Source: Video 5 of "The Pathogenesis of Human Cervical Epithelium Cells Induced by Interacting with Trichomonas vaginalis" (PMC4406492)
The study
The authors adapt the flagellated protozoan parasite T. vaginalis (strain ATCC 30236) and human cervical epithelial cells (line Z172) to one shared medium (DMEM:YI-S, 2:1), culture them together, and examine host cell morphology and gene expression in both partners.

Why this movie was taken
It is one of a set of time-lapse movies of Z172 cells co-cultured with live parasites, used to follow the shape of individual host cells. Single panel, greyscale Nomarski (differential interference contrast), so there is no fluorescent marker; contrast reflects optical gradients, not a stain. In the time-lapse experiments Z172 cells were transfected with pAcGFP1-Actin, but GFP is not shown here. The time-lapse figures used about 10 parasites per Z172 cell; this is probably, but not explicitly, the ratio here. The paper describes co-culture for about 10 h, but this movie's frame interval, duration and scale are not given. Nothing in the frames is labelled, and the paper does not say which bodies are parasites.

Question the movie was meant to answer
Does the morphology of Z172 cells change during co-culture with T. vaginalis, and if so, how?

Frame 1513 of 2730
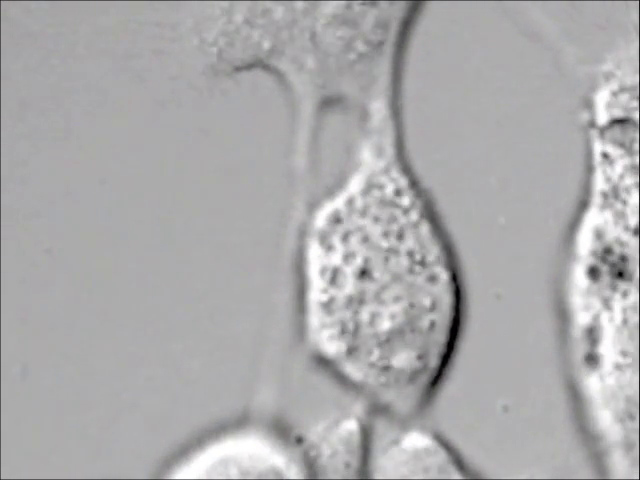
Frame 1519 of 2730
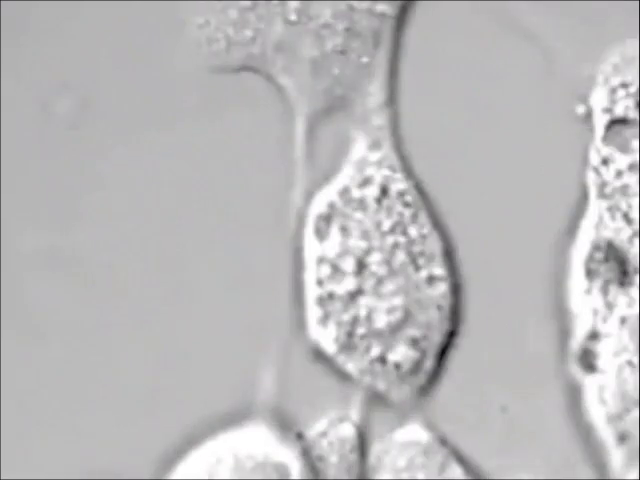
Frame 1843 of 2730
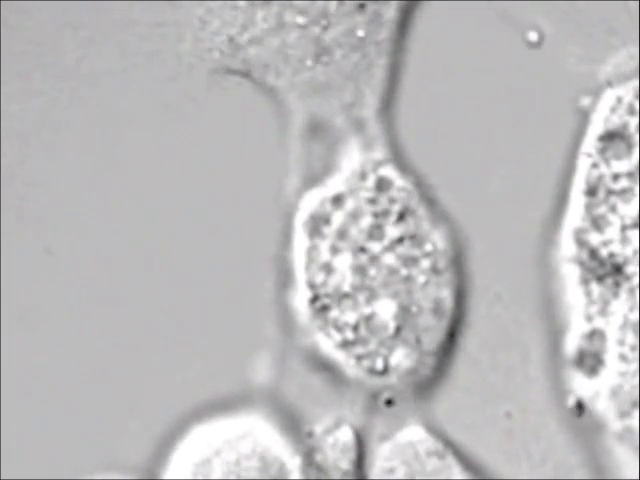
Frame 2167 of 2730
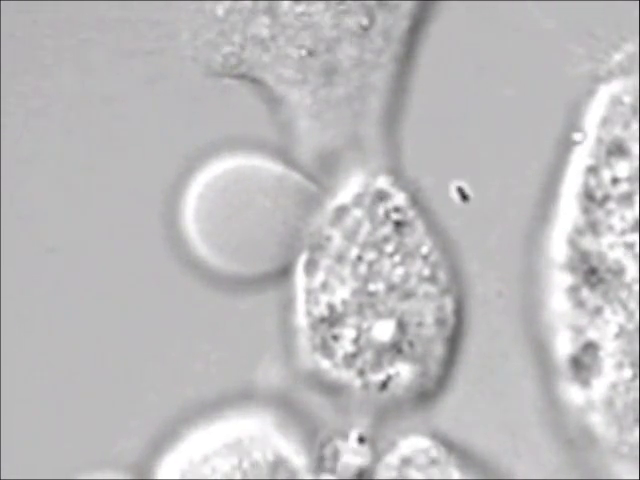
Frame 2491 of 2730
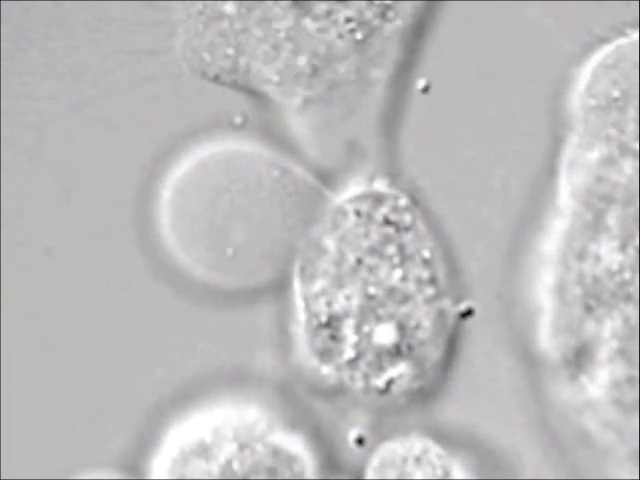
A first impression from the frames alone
The giant bleb grows in two steps separated by a plateau. Seen: a small knob at 1856 is a rounded dome by 1930, is about the same size at 2004, is clearly larger at 2078 and larger again at 2152. Notes place the second step at about 2020, with a second bulge beside the first. Knowledge: ordinary blebs expand quickly, rebuild a cortex and retract. Inference: the plateau may be a pressure balance or a partly rebuilt cortex, and the second step a new tear in membrane-cortex attachment beside the first. A stalled and then re-triggered bleb would be a staged failure rather than a single rupture.

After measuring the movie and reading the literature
A dying cell's giant blister inflates twice
In one human cervical cell dying alongside Trichomonas parasites, a smooth blister inflates, almost stalls while slowly creeping, and then abruptly bulges again from its lower-left side, with the old outline still visible inside the new one for a while.

The evidence is one bleb on one cell (1 of 1), with no independent repeat: S6 is the same cell, and S1 and S3 showed no such bleb in the frames sampled. The tests that would settle mechanism, cortex, membrane and calcium reporters or optical sections, cannot be run here. The available proxy, GFP-actin, shows no distinct rim during the stall, which counts against a rebuilt cortex.

What is seen is clear. A rounded cervical epithelial cell, shared with Trichomonas earlier on, pushes a clear, granule-free dome from its upper-left shoulder. The first burst is over within about 30 frames. For the next 120 frames the dome nearly stops: tracked area grows at 10 px2 per frame, against 154 in the first burst and 215 in the second. It is a slow creep rather than a true plateau; the upper edge holds nearly still while the lower edge and base inch downward and the tip turns angular. From frame 2016 a blurred skirt appears around the still sharp first outline, and within 15 frames the lower-left edge has leapt outwards while the upper edge has hardly moved. The old rim remains visible inside the new dome until about frame 2080-2090. The merged dome then keeps swelling. Frame differences and focus scores exclude a recording break or refocus, and no parasite is seen touching the dome at onset.

In S6, registered by hand-picked landmarks, the first dome's footprint remains brighter than the new dome. That fits retained actin, but also a thicker light path or two overlapping blebs. The sharp edge between the zones sits at nearly constant grey levels, with similar bands elsewhere, so its sharpness and later retreat cannot be trusted.

The best reading is a secondary bulge from the flank and base of a stalled bleb (about 0.55); two neighbouring blebs that coalesce is the main rival (about 0.35). The visible base jump comes with or just after the second burst, so 'a new tear beside the first' is compatible but unproven. What caused the stall is untested.

The paper labels what appears to be this cell necrosis (oncosis) in Fig 4; the passages read and Figs 2-4 give no account of bleb growth. The control figures S2-S4 were not viewed. The nearest paper opened, PMC7817837, describes blebs changing state and retracting. What remains new is one well-measured example, without a reliable clock, of familiar bleb mechanics in a dying cell.

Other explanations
(1) Two separate blebs from neighbouring shoulder sites at different heights, overlapping in projection and then coalescing. For: the second starts as a blurred, out-of-plane halo and the base extends downward; overlap would make the first footprint brighter in GFP. Against: no separate neck is resolved and a single smooth dome is left by about 2100. About 0.35; needs optical sections. (2) As the cause of the stall: pressure balance or limited membrane supply with no cortex, then a new tear or renewed swelling. For: no actin rim resolved; the cell is losing GFP; growth never fully stops and never reverses. Against: does not by itself explain the persistent inner rim. About 0.5 as cause of the stall. (3) Focus change, frozen frames or a splice: focus scores and frame differences show none, and S6 shows the step independently of DIC contrast. Below 0.03. (4) Parasite contact triggering step two: none is seen on the bleb at 1986-2026; a cell and debris enter at the far upper right only at about 2031-2041, after onset. Below 0.05, though an object out of plane cannot be excluded. (5) Smooth growth sampled unluckily: excluded by the area curve.

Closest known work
Nearest opened: PMC7817837 (keyword passages only; a check, abstract): expanding and retracting blebs differ in calcium, cytoplasmic fluidity and cortex reassembly. Same: a bleb changes state as its cortex reforms. Different: there the blebs retract; no re-expansion found with the words searched. PMC3989058 (opened, keyword passages only): review; membrane supply may slow bleb growth, another possible cause of a stall; no bleb-on-bleb passage found. PMC4632591 (abstract only): cortex reforms inside the bleb and retracts it; here no retraction. PMC12699424 (abstract only): a bleb stabilises as a new cortex forms beneath it; no second burst in the abstract. PMC8293990 (abstract only): osmotic swelling and blebbing in pyroptotic astrocytes. PMC3513597 (abstract only): oncosis with swelling, blebbing and rupture. From memory, unchecked: secondary blebs, circus blebbing and actin scars left by successive blebs. Left as new: only the measured two-step growth of one giant, non-retracting bleb in a dying, parasite-exposed cell.

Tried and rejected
Frozen frames and focus jump: rejected. Actin scar proved by the sharp GFP front: rejected as proof, because the front sits at nearly fixed grey levels (about 57 to 45) and similar banding occurs elsewhere. Resolved actin rim on the bleb in the plateau: looked for, not seen. Base jump before the second burst: looked for, not seen at 5-frame sampling. Sudden GFP loss triggering step two: body and upper-cell GFP fall steadily, with no break at 1856 or 2016 in the sampled values; the bleb fades only from about 2305. Visible body shrinkage at the step: body width kymograph is steady. Area excursions near 2311-2341 and 2576 are passing bodies caught by the tracker. Neighbouring-cell bulges after 2448 were viewed but not measured.

